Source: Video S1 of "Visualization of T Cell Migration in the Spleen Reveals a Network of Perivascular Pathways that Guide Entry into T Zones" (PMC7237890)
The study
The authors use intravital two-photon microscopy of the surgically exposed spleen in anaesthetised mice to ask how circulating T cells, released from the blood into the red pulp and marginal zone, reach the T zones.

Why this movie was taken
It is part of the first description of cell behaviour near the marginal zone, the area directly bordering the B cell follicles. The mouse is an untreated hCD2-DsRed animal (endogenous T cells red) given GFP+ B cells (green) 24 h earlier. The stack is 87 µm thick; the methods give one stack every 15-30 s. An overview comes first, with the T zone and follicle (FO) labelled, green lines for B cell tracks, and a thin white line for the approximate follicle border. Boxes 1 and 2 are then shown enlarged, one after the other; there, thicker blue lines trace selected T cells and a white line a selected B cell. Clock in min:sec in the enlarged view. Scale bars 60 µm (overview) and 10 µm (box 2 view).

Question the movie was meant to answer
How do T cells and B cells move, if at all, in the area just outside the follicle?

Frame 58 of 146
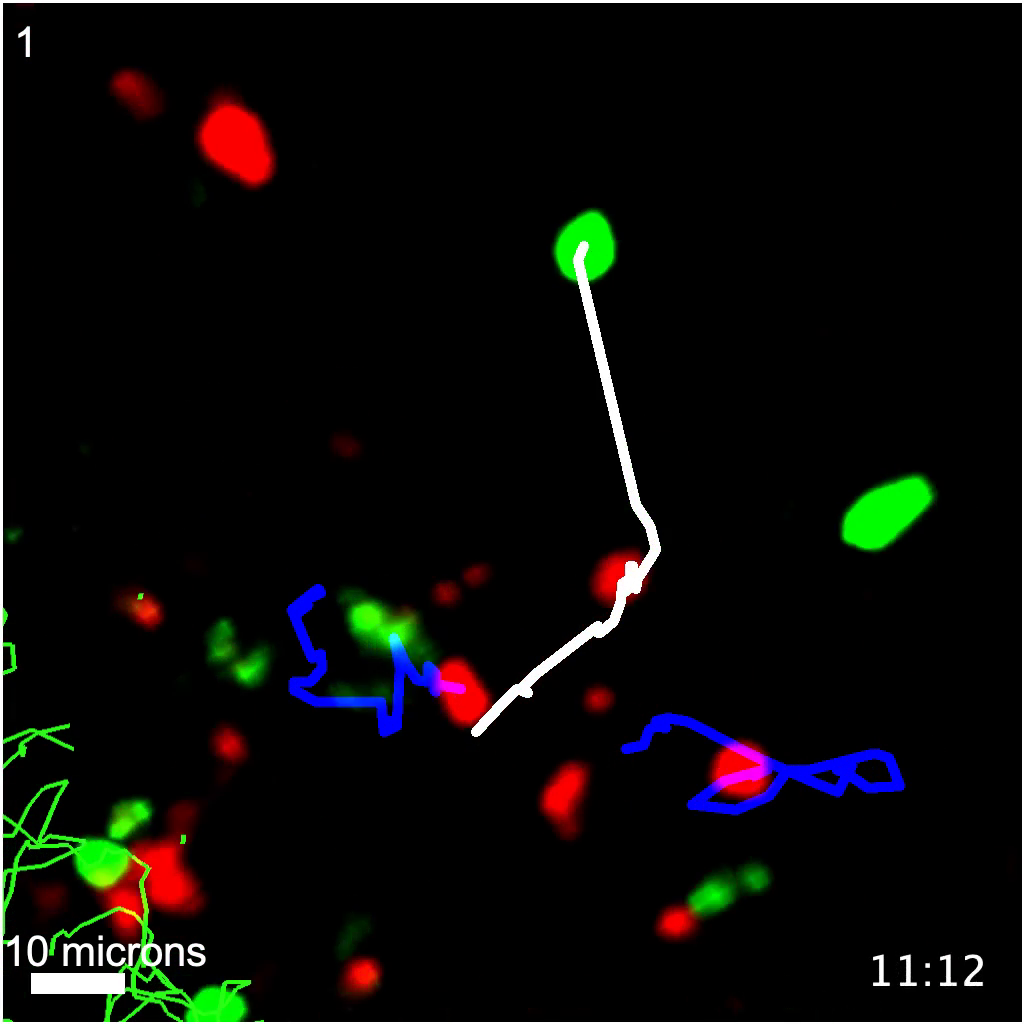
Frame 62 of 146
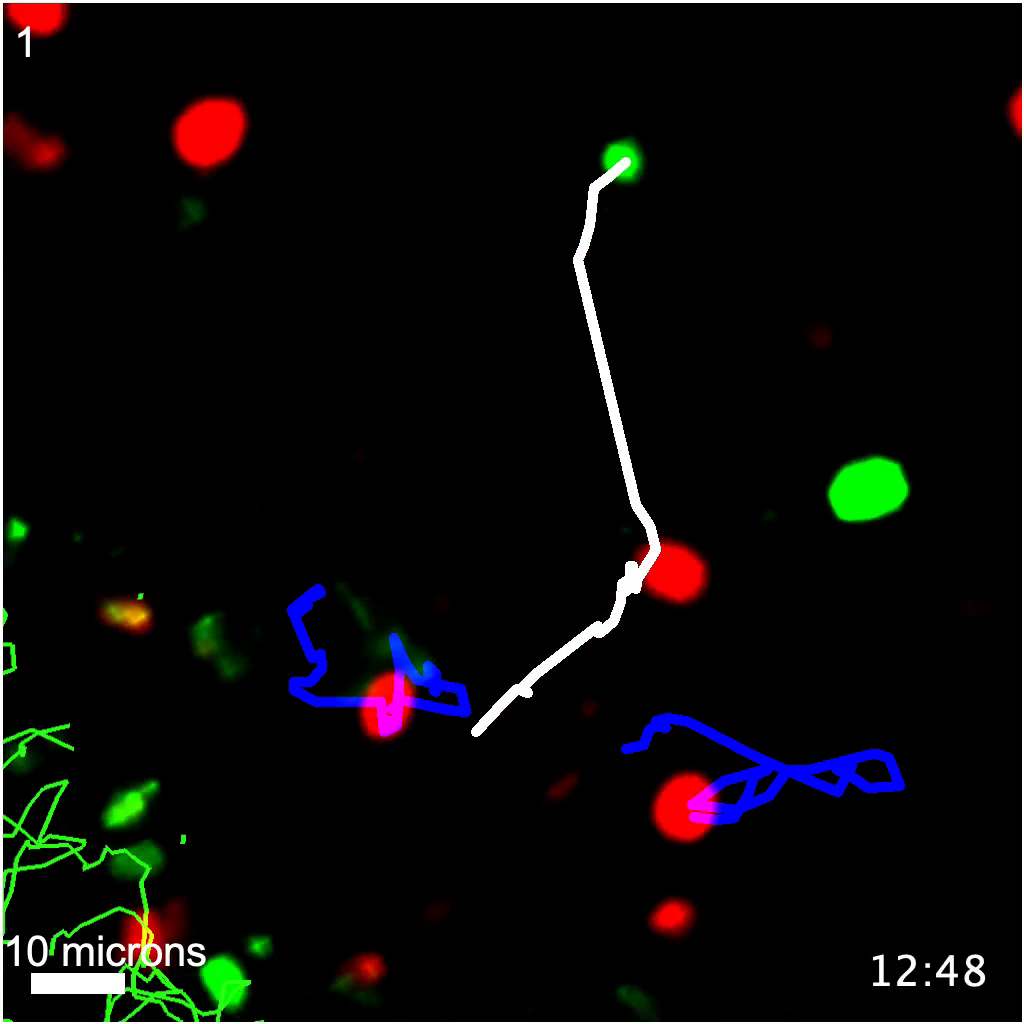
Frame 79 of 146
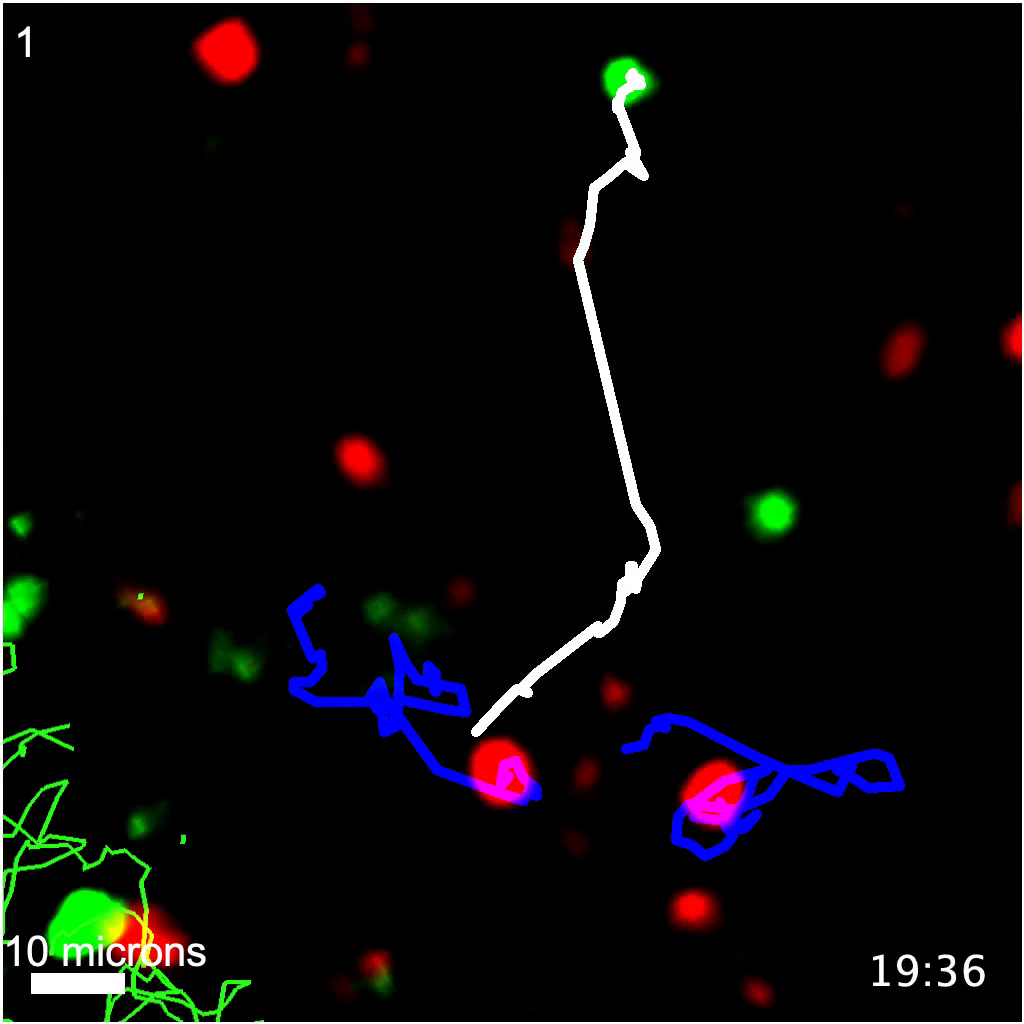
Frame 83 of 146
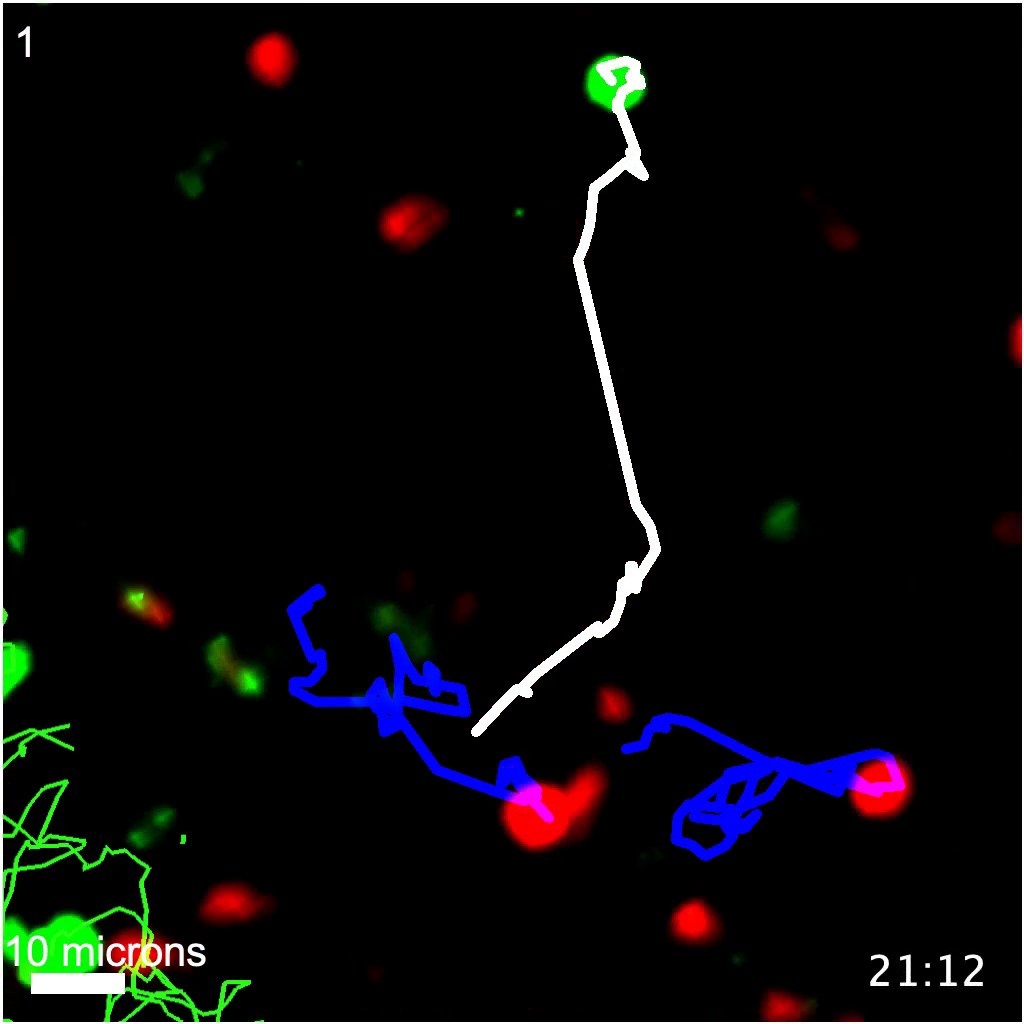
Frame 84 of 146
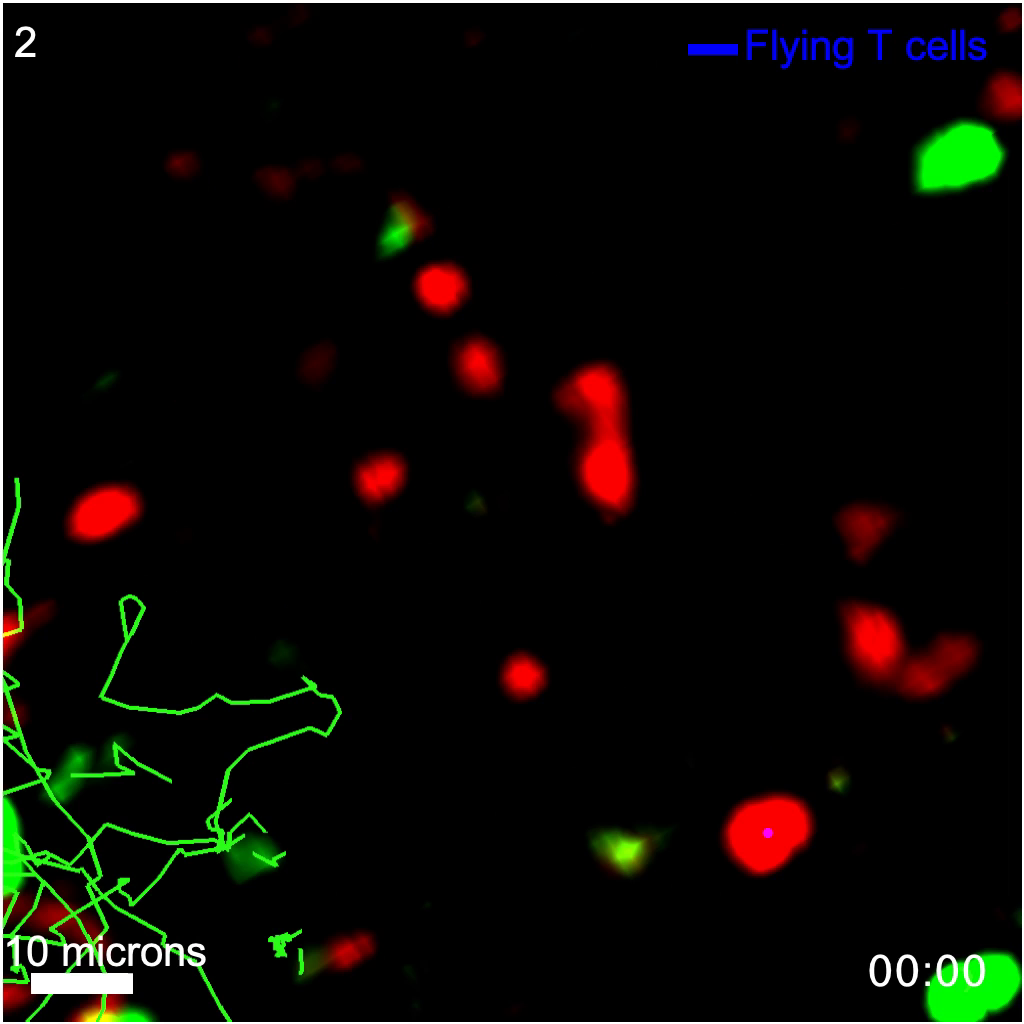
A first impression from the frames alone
The fastest lymphocyte displacements share one direction along the follicle border, while crawling steps do not. The B cell jump (09:12-10:48), the 'flying' T cell's opening hop, its later straight burst, and an apparent T cell jump beside the follicle all point the same general way, from box 2 toward box 1 and roughly parallel to the border. Crawling T cells in the same space go in several directions and reverse. A common heading limited to fast, straight moves is what blood flow through connected open spaces would give. It is a better discriminator than speed, because speeds overlap at about 28-30 µm/min. The notes treated each jump separately. Caveats: there are only about four events, some with uncertain identity, and one fast step by a 'migrating' T cell (about 20:48-21:12) goes away from the follicle instead.

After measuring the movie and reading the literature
Fast cell hops do not share one heading
Four sudden lymphocyte hops beside one spleen follicle point roughly the same way, but of the ten fast steps I could list in this movie only two ran along the follicle edge, so the shared heading looks mostly like selection; that some cells move fast away from the follicle is already in the paper.

The tests that would settle this, a flow tracer, faster sampling and depth-resolved tracking, cannot be run on this projected movie, and no other opened movie tests the claim. What follows concerns one movie.

Outside the splenic follicle blood percolates through open spaces, and the authors say lymphocytes there are sometimes swept along. The first reader proposed that the fastest displacements share one heading, parallel to the follicle border, while crawling steps do not.

All four named displacements are there. The marked B cell moves 27 µm in one 24 s interval at 102 degrees. The flying T cell opens with 8.6 µm at 107 degrees and later moves 12.2 µm at 62 degrees. A round T cell beside the follicle seems to hop 13.8 µm at 82 degrees. Drift is negligible. T cell speeds do overlap, 30 against 28 µm/min; the B cell, at 68 µm/min or more, stands apart.

The heading does not hold when more steps are counted. Pairing vanished with newly appeared cells, then chaining the crawlers, gave ten usable steps of at least 8 µm. The additions head to 33 degrees (the same flying B cell), 0 (an unmarked T cell) and 351, 343, 329 and 196 (crawlers). Two of ten run within 30 degrees of the border line. Eight of ten have an outward component, but that bias is weak: about 2.4 SD among unfiltered 6-16 µm pairs, not significant at 8-16 µm, absent at 8-32 µm.

Some results favour the first reader. The six steps not made by labelled crawlers all lie between 0 and 107 degrees (R = 0.79), the four fast crawler steps lie outside, and moderate 2.5-5 µm steps have no net direction. This rests on few cells and was noticed afterwards, and a crawler step of 7.4 µm at 91 degrees falls inside the range. It runs oblique to the border, about 66 degrees on average, not along it.

The flying T cell's final zigzag should not be used: at frame 141 the track lands on a smaller cell beside a dim object already visible in frame 140, probably an identity switch.

Fast movement toward the red pulp, away from follicles, is the paper's own statement, and Figure 1B shows these tracks. Other work describes flow from the marginal sinus to the red pulp, and red cells flowing uniformly in some marginal zone regions and irregularly in others.

I conclude that the hops are seen, the border-parallel heading is not supported, and flow as their cause is untested here. Nothing new is established; a stream oblique to the border remains possible.

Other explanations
1. One stream parallel to the border carries the fast cells (first reader). For: two hops, in boxes 1 and 2, at 102 and 107 deg; the four named have R = 0.95. Against: 2 of 10 fast steps within 30 deg of the tangent; burst 53 deg off; tangent index -0.02 to 0.12. About 7%.
2. A stream oblique to the border carries non-crawlers only. For: 6 of 6 non-crawler steps in 0-107 deg. Against: post hoc, four cells, two identities inferred. About 12%.
3. Loose outward bias from follicle to red pulp, overlapping with the best explanation. For: 8 of 10 outward; 2.4 SD at 6-16 µm; PMC5741619 describes such a flow. Against: 48-49 at 196 deg is inward; no significant bias at 8-16 µm and none at 8-32 µm; crawlers contribute to it. About 35% that it is real.
4. Identity swaps in an 87 µm projection at 24 s. For: 140-141. Against: more mutual pairs than in time-shifted pairing (9 vs 2.5 in box 1, 13 vs 5.4 in box 2). Explains some events.
5. Stage drift: excluded for the jumps.
6. Active crawling: possible for T steps of 20-34 µm/min, since a labelled crawler reached 28; unlikely for the B step.

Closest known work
Nearest: PMC7237890 (opened, source): same cells, fast directional movement away from follicles, attributed to flow; no shared heading claimed. PMC10761324 (opened in passages): labelled red cells pass through the mouse marginal zone with uniform flow in some regions and irregularly in others; same compartment, but not lymphocyte jumps versus crawling. PMC5741619 (opened in passages): describes flow from the marginal sinus toward the red pulp and tests B cell migration under flow in vitro; outward, not border-parallel. Arnon et al. 2013, cited by the source for the same B cell behaviour, was not available under the id tried, so not read. PMC5805169 and PMC9526706 (human vessel models) seen in search results only. LEFT AS NEW: nothing established; only the weak, post hoc oblique alignment of six non-crawler steps.

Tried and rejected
Displacement clouds in eight sectors: short-step excess, no clear sector excess at 9-30 µm; low power for rare jumps. First vanish/appear screen missed the B cell jump because the white overlay leaked into green; fixed in a check, which recovers it. The screen still missed two crawler steps that chaining found, so the list is not exhaustive. Greedy chaining of the marked B cell jumped to the wrong green cell at frame 57 (354 deg); not used. Pairs 136-137 (21.7 µm) and 77-78 (30.7 µm) rejected as re-emerging or mismatched cells. The pair 109-110 at 319 deg (10.0 µm, area 3754 to 2421) and 79-80 at 321 deg (8.5 µm) were left out of the ten as unclear; neither points along the shared heading. Red-cell streaks in mmc7 align within about 10-11 deg locally but mostly inside tracks or vessels, so do not test marginal zone flow. mmc3 and mmc5: frame-difference check only.

